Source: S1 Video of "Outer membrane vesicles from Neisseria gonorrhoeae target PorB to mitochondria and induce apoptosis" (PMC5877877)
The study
The authors purify outer membrane vesicles (OMVs) released by the bacterium N. gonorrhoeae, add them to cultured macrophages, and test what becomes of the vesicle proteins and of the host cells.

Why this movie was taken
It is part of the live-cell imaging used to follow single cells over time. The cells are bone marrow-derived macrophages from wild-type C57BL/6 mice, treated with OMVs; a companion movie shows cells given buffer (PBS) only. The treatment is not printed in the frames and is taken from the caption. Single panel, bright field with three fluorescent colours overlaid: TMRM (red, reports mitochondrial membrane potential), Draq7 (blue, a DNA dye that cannot cross an intact plasma membrane, so it marks dead cells), and a caspase-3/7 substrate (green, fluoresces when these caspases are active). Widefield microscope, 10x objective, one frame every 30 min for 48 h; clock printed as hours:minutes. Scale bar 100 µm.

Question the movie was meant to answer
Do cell shape, mitochondrial membrane potential, caspase-3/7 activity and viability change in macrophages exposed to OMVs, and if so, when?

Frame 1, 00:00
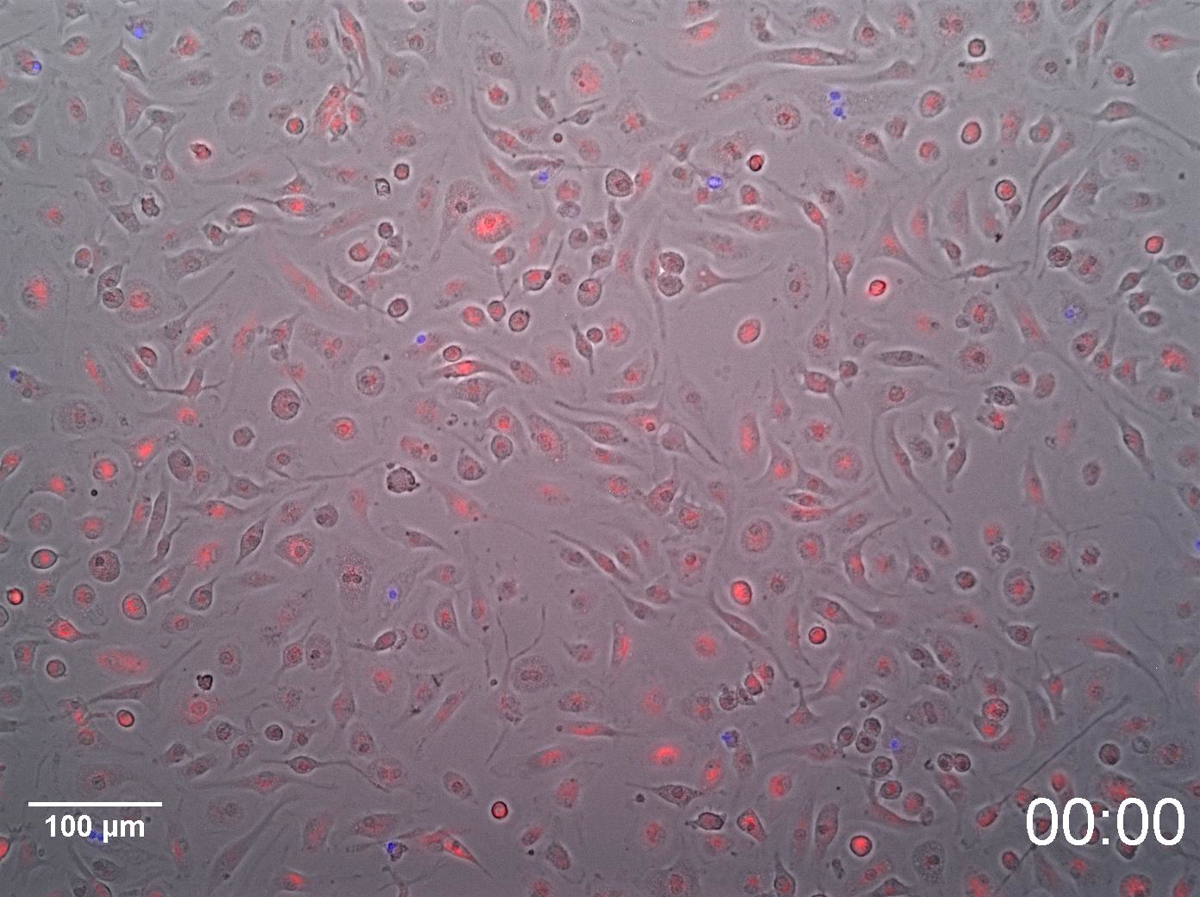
These are macrophages grown from mouse bone marrow, adherent phagocytes that continually sample their surroundings. They now face vesicles shed from the outer membrane of *N. gonorrhoeae*, which are far too small to see here. In other work, such vesicles carry lipooligosaccharide and porins, which macrophages can detect through Toll-like receptors or take up. The experiment asks whether this cargo only activates the cells or also kills them, and in what order the steps come. Respiring mitochondria pump protons and hold a negative matrix potential that accumulates TMRM, caspase-3/7 cleave their substrate during apoptosis, and Draq7 reaches DNA only once the plasma membrane fails.

At the start the population is largely healthy. Most cells retain TMRM, concentrated around the nucleus where mitochondria cluster, so their inner membranes are polarised; its brightness varies between cells, partly because rounded cells stack more mitochondria in the light path. Many macrophages are spread flat or drawn into spindles with long processes, while others are rounded, probably loosely attached or recently settled. Only a dozen or so nuclei take up Draq7, likely background death from culture and handling, and no caspase-3/7 activity is evident. This is the baseline against which any vesicle effect must be judged.

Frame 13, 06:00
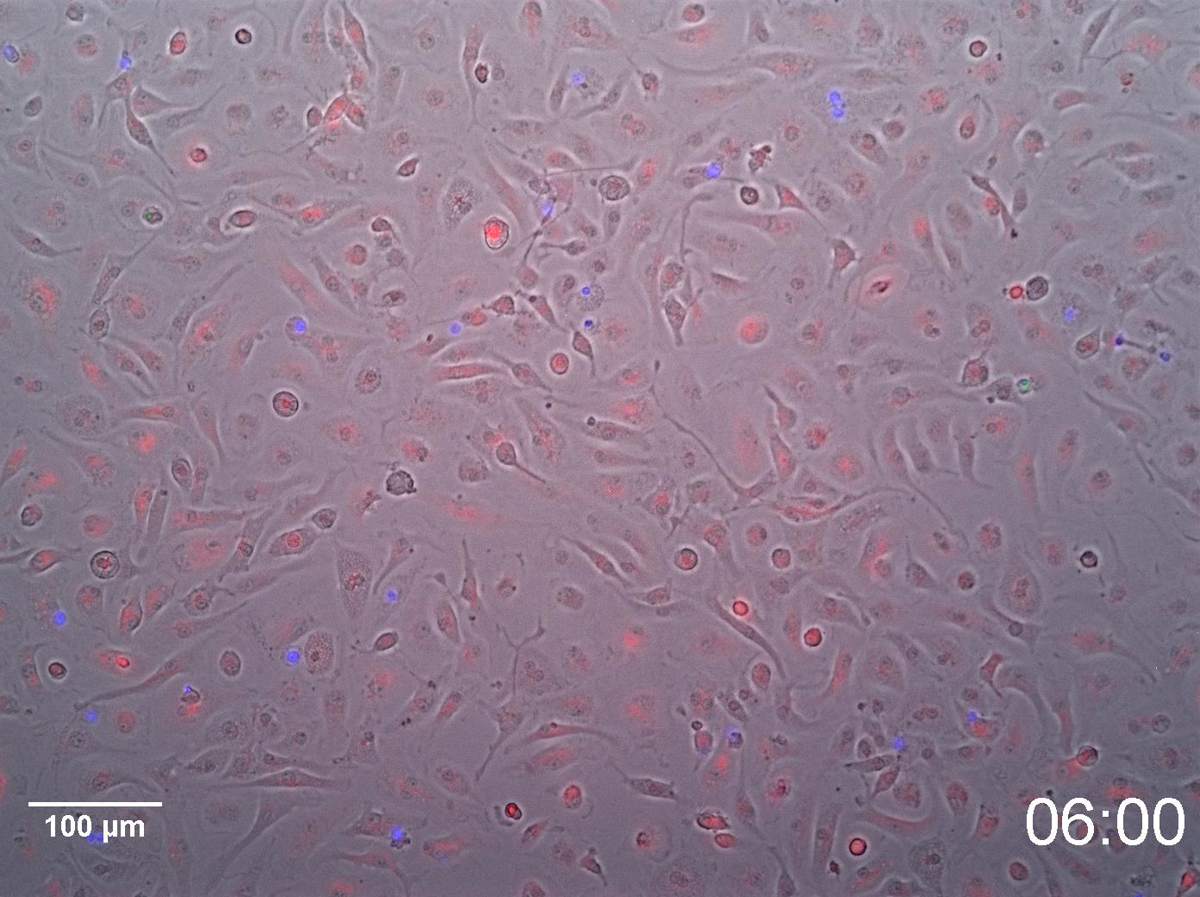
Most macrophages are still alive and adapting six hours into OMV exposure, while a few die one at a time. Many initially rounded cells have flattened or elongated, so the monolayer looks more spread; this could be ordinary settling or early activation. TMRM persists in most cells, but its contrast has fallen by about 30%, which may mean mild depolarisation, though flattening, dye loss or bleaching could also contribute.

One cell near the centre shows an apoptotic order. It contracts with concentrated TMRM at 1 h, has lost that signal and become ragged by 2 h, activates caspase-3/7 by 2:30, and admits Draq7 by 5:30 as the caspase signal disappears. Probably its mitochondria failed first, caspases dismantled it, and the unengulfed corpse then leaked its cleaved reporter. A second cell, at the right, is caspase-positive from 3:30. A third, at the lower left, runs faster: it is caspase-positive only at 5:00–5:30 and Draq7-positive by 6:00. A granular neighbour of the first gains Draq7 by 5 h without shrinking and without visible caspase activity, hinting at lytic death or a missed pulse. Draq7-positive nuclei rise from about a dozen to about twenty, and without the PBS movie these deaths cannot be assigned to OMVs.

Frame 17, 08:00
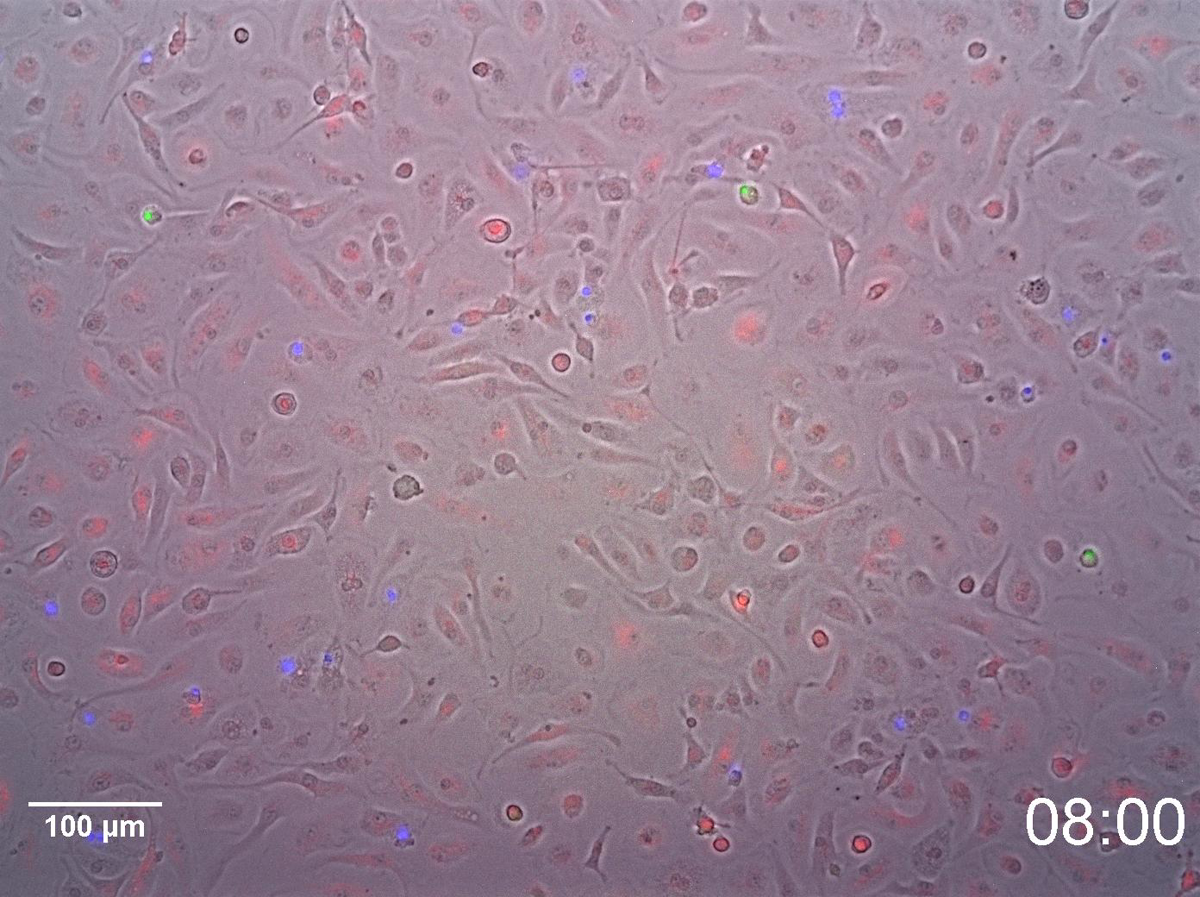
Individual macrophages continue to enter apoptosis while most of the population stays intact and motile; there is still no synchronous wave of death. Three cells now show strong caspase-3/7 activity. One at the left builds its signal gradually from a faint start at about 6 h. The other two, in the upper centre and at the right, were already rounded with little TMRM at 6 h and light up only by about 7:30–8 h. Both had been contracted and TMRM-bright earlier, the right-hand one at 2 h and the upper-centre one at 4 h, so they lost mitochondrial charge hours before their executioner caspases became active.

The caspase-positive cell seen at the right at 6 h now admits Draq7, repeating the earlier caspase-then-leak order. A large granular cell at the lower left collapses between 7:30 and 8 h and gains Draq7 after only a faint caspase signal in its nucleus at 7:30, so its membrane probably failed quickly.

TMRM dims further in many surviving cells, including one near the centre that shows neither death marker. Depolarisation may therefore precede commitment, but shifting background brightness and dye loss weaken that reading.

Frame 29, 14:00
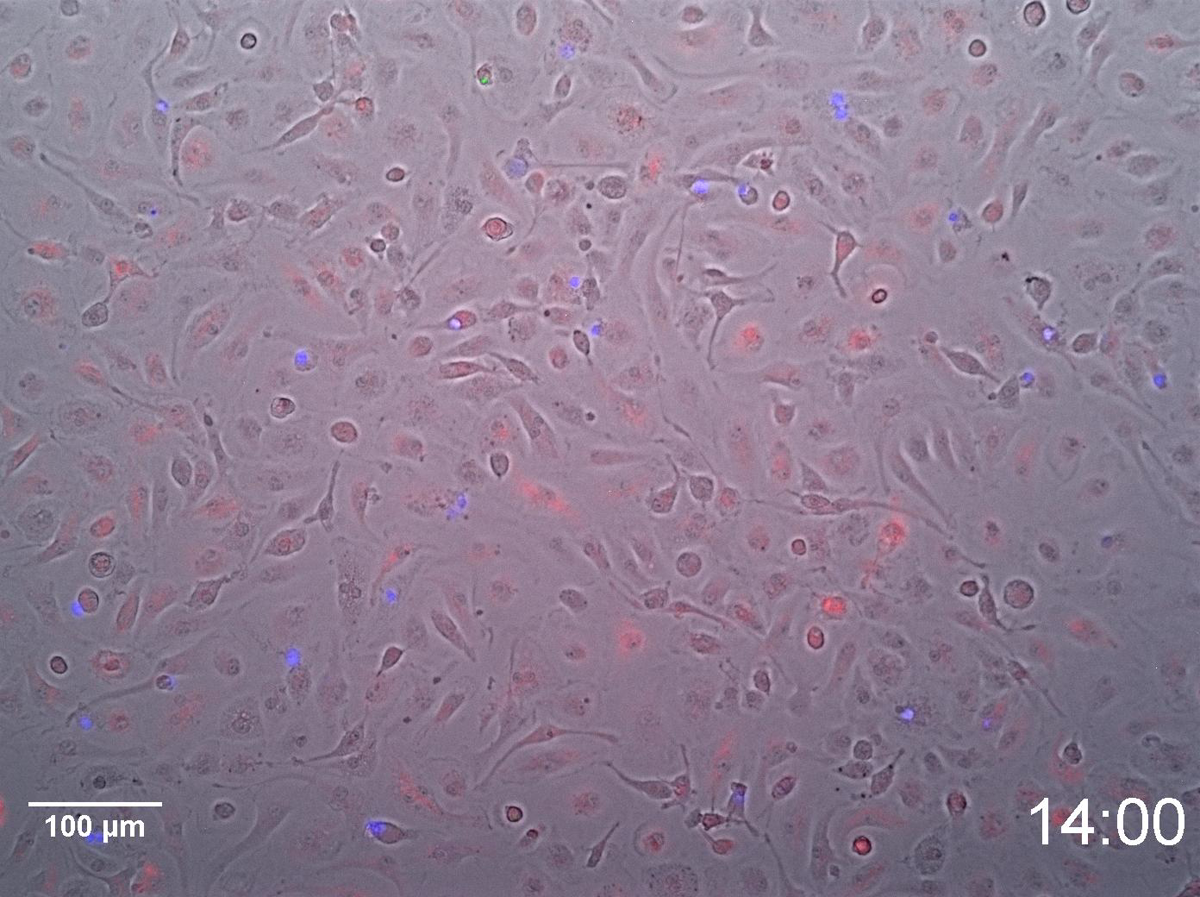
Dying macrophages complete apoptosis singly, while most neighbours stay attached and keep changing shape. All three cells that were caspase-3/7-positive at 8 h admit Draq7 by about 10 h as their caspase signal vanishes. A granular, TMRM-poor cell left of centre, unmarked at 8 h, is faintly caspase-positive at 9 h and Draq7-positive by 9:30, and its nucleus then fragments. Across the cells so far, the caspase phase has lasted from about half an hour to about three and a half hours, so single-time-point counts will miss many deaths. At 14 h only one rounded cell, near the top, is weakly caspase-positive, from 12:30.

Surviving macrophages as a population hold least TMRM at about 9–12 h, less than half the starting contrast, with no matching wave of caspase activity or Draq7. That suggests broad partial depolarisation short of death, although dye loss could contribute.

Draq7-positive bodies barely increase overall despite these deaths. At the right, a loose Draq7 body comes to lie over a spread macrophage by 10 h, turns compact and bright, and stays there to 14 h, which fits engulfment (efferocytosis). The small Draq7 nucleus of the lower-left cell that collapsed at 8 h instead fades by about 11 h, so corpses also disappear from the count through dye loss or breakdown.

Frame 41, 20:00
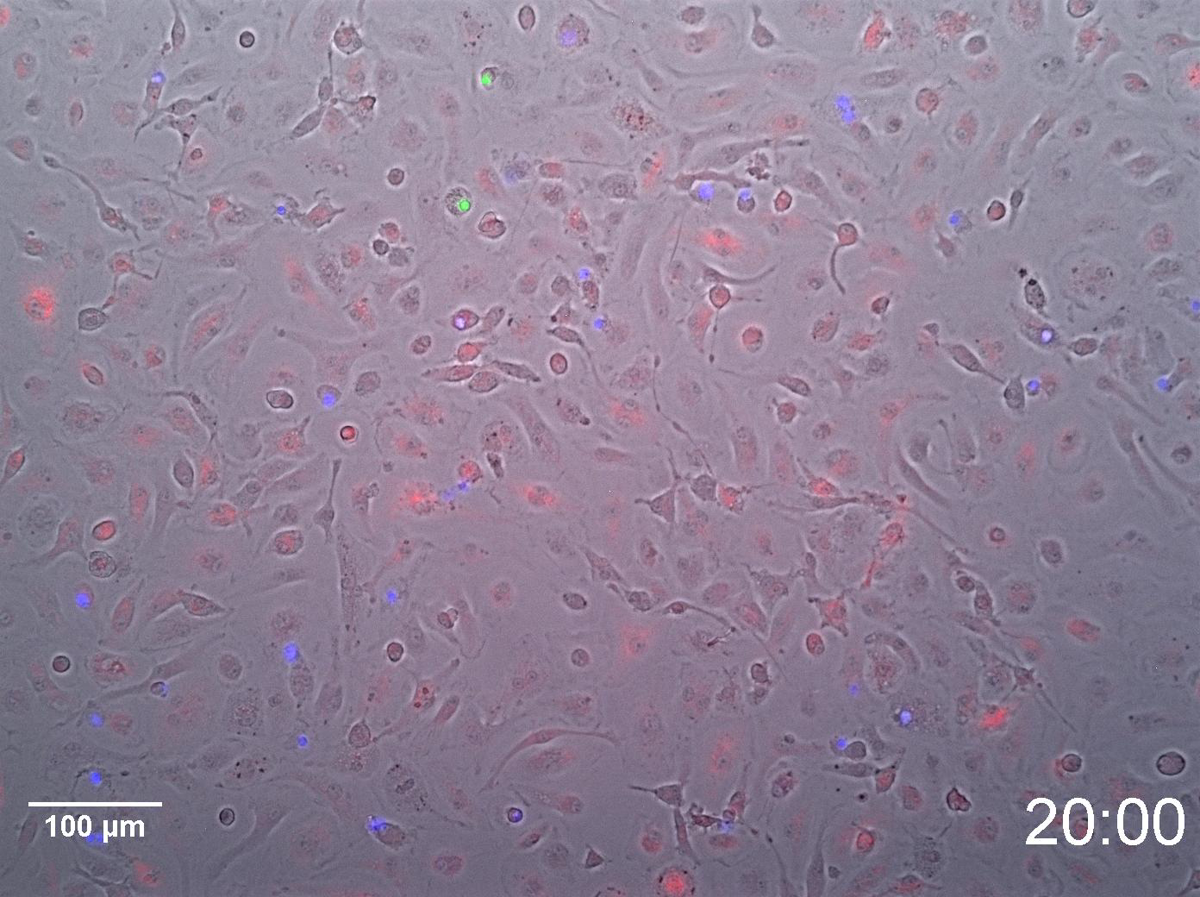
Most macrophages remain alive and attached at 20 h, still changing shape, while deaths continue singly and at different tempos. A rounded cell at the lower centre blebs and activates caspase-3/7 by 14:30, peaks near 16 h and admits Draq7 by 17 h, another apoptosis completed within a few hours. The weakly positive cell near the top instead stays caspase-positive from 12:30 through 20 h and brightens without Draq7, so execution can also stall for more than seven hours.

Left of centre, a granular, TMRM-poor macrophage rounds up by 17 h and gains caspase signal only at 20 h. Mitochondrial decline probably precedes its caspase activation by hours, although the compact, off-centre spot could be an engulfed apoptotic body rather than its own nucleus. Another cell flares with TMRM at 17 h, then contracts by 19 h without death markers, resembling the early contraction seen at 1 h.

TMRM persists patchily and is a little stronger than at its low point near 9–12 h, and Draq7-positive bodies rise only from about 25 to 30, so there is still no population-wide mitochondrial collapse.

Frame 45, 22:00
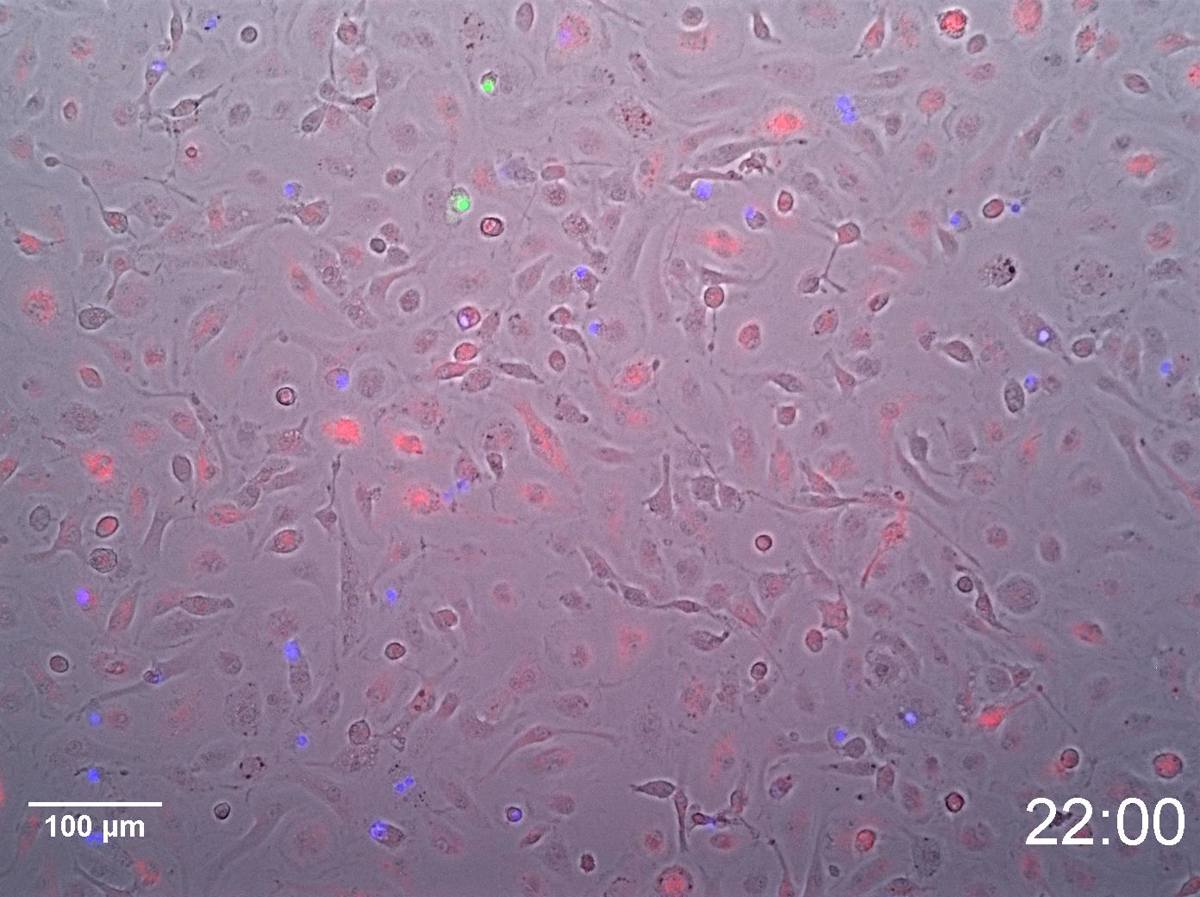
Macrophages still die individually, and rounding with a change in TMRM does not always mean death. Left of centre, the cell that flared at 17 h and contracted by 19 h brightens with TMRM from 20:30 and spreads again by 22:00 without either death marker, so its mitochondria are polarised and it has probably re-adhered. Two nearby cells swing in opposite directions, one dimming between 21:30 and 22:00 as the other brightens. Such out-of-phase changes argue against illumination alone, and could reflect fluctuating membrane potential or mitochondria moving in and out of focus.

The granular cell that turned caspase-positive at 20 h brightens to about 21 h, and its signal then extends beyond the original spot while Draq7 stays out. This favours its own caspase activation over an engulfed body. The top caspase-positive cell also still excludes Draq7, so its slow course continues.

At the lower left of centre, a flat, granular macrophage with two nuclei, which had lost its TMRM by about 19–20 h, admits Draq7 into both nuclei at 21:00. It neither shrinks nor shows a caspase phase, and its nuclei stay round, which fits lytic death better than apoptosis, though a brief pulse could be missed. A dark, granular cell at the right rounds up unmarked, its fate still open.

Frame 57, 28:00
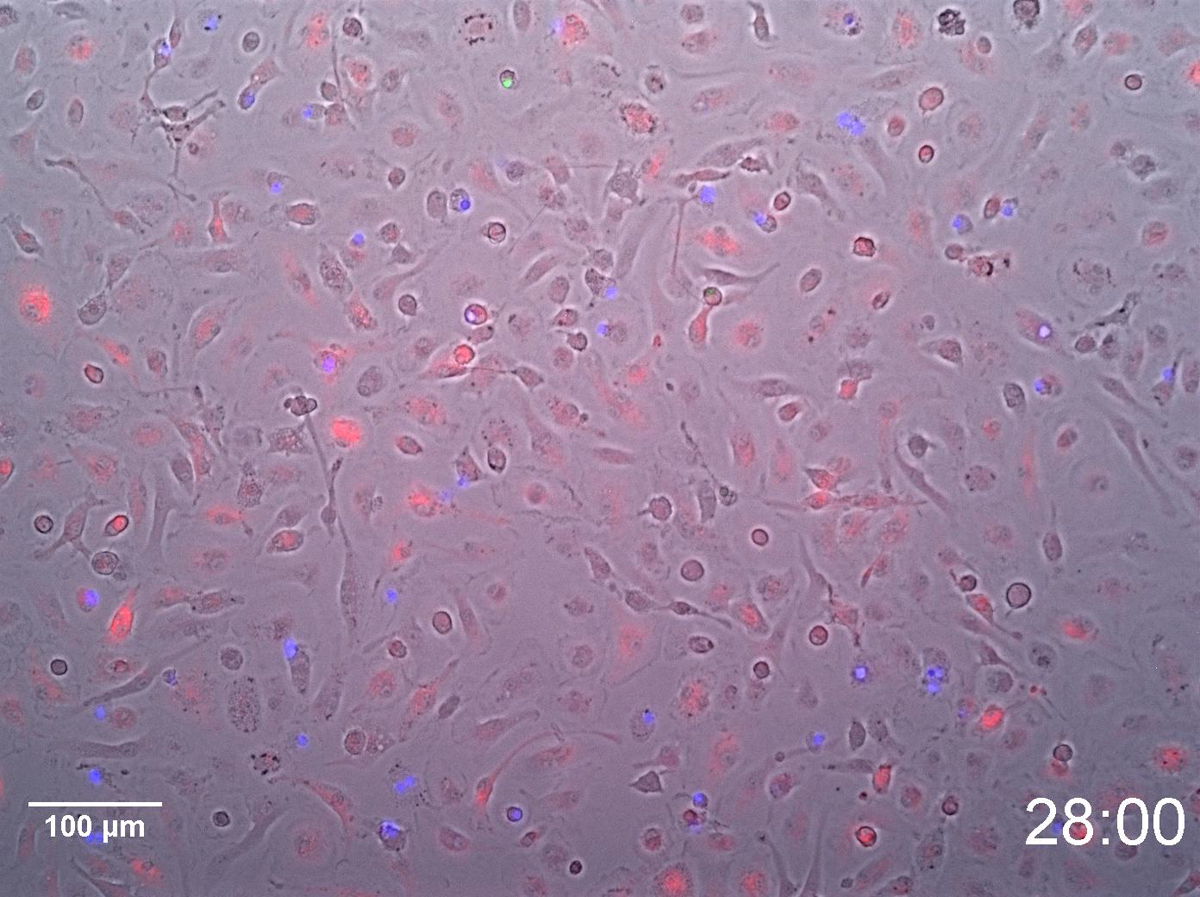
Macrophages keep dying singly while most stay attached, and TMRM has recovered most of its starting contrast by 28 h, so the dip near 9–12 h was not a lasting collapse. The granular cell that turned caspase-3/7-positive at 20 h admits Draq7 by 23 h as its caspase signal vanishes, supporting its own death rather than an engulfed body. Three more cells, one at the lower centre (24:30) and two at the upper left (25:30 and 26:30), are caspase-positive in a single frame and Draq7-positive half an hour later. The top caspase-positive cell dims without Draq7 after more than 15 h, so some corpses or stalled cells keep sealed membranes.

A rounded cell right of centre still holds TMRM when it blebs at 26:30, dims over the next hour and becomes faintly caspase-positive at 28 h, so here contraction comes before clear mitochondrial loss. At the upper right, a TMRM-bright cell loses its signal and turns lumpy within an hour, yet stays unmarked for five more hours, so collapse and execution can be uncoupled. Between these cells, a branched cell retracts its processes and flares with TMRM at 26 h, then rounds while keeping TMRM, probably because contraction concentrated its mitochondria.

Draq7-positive bodies rise from about 31 to 40, scattered, with a small group at the lower right.

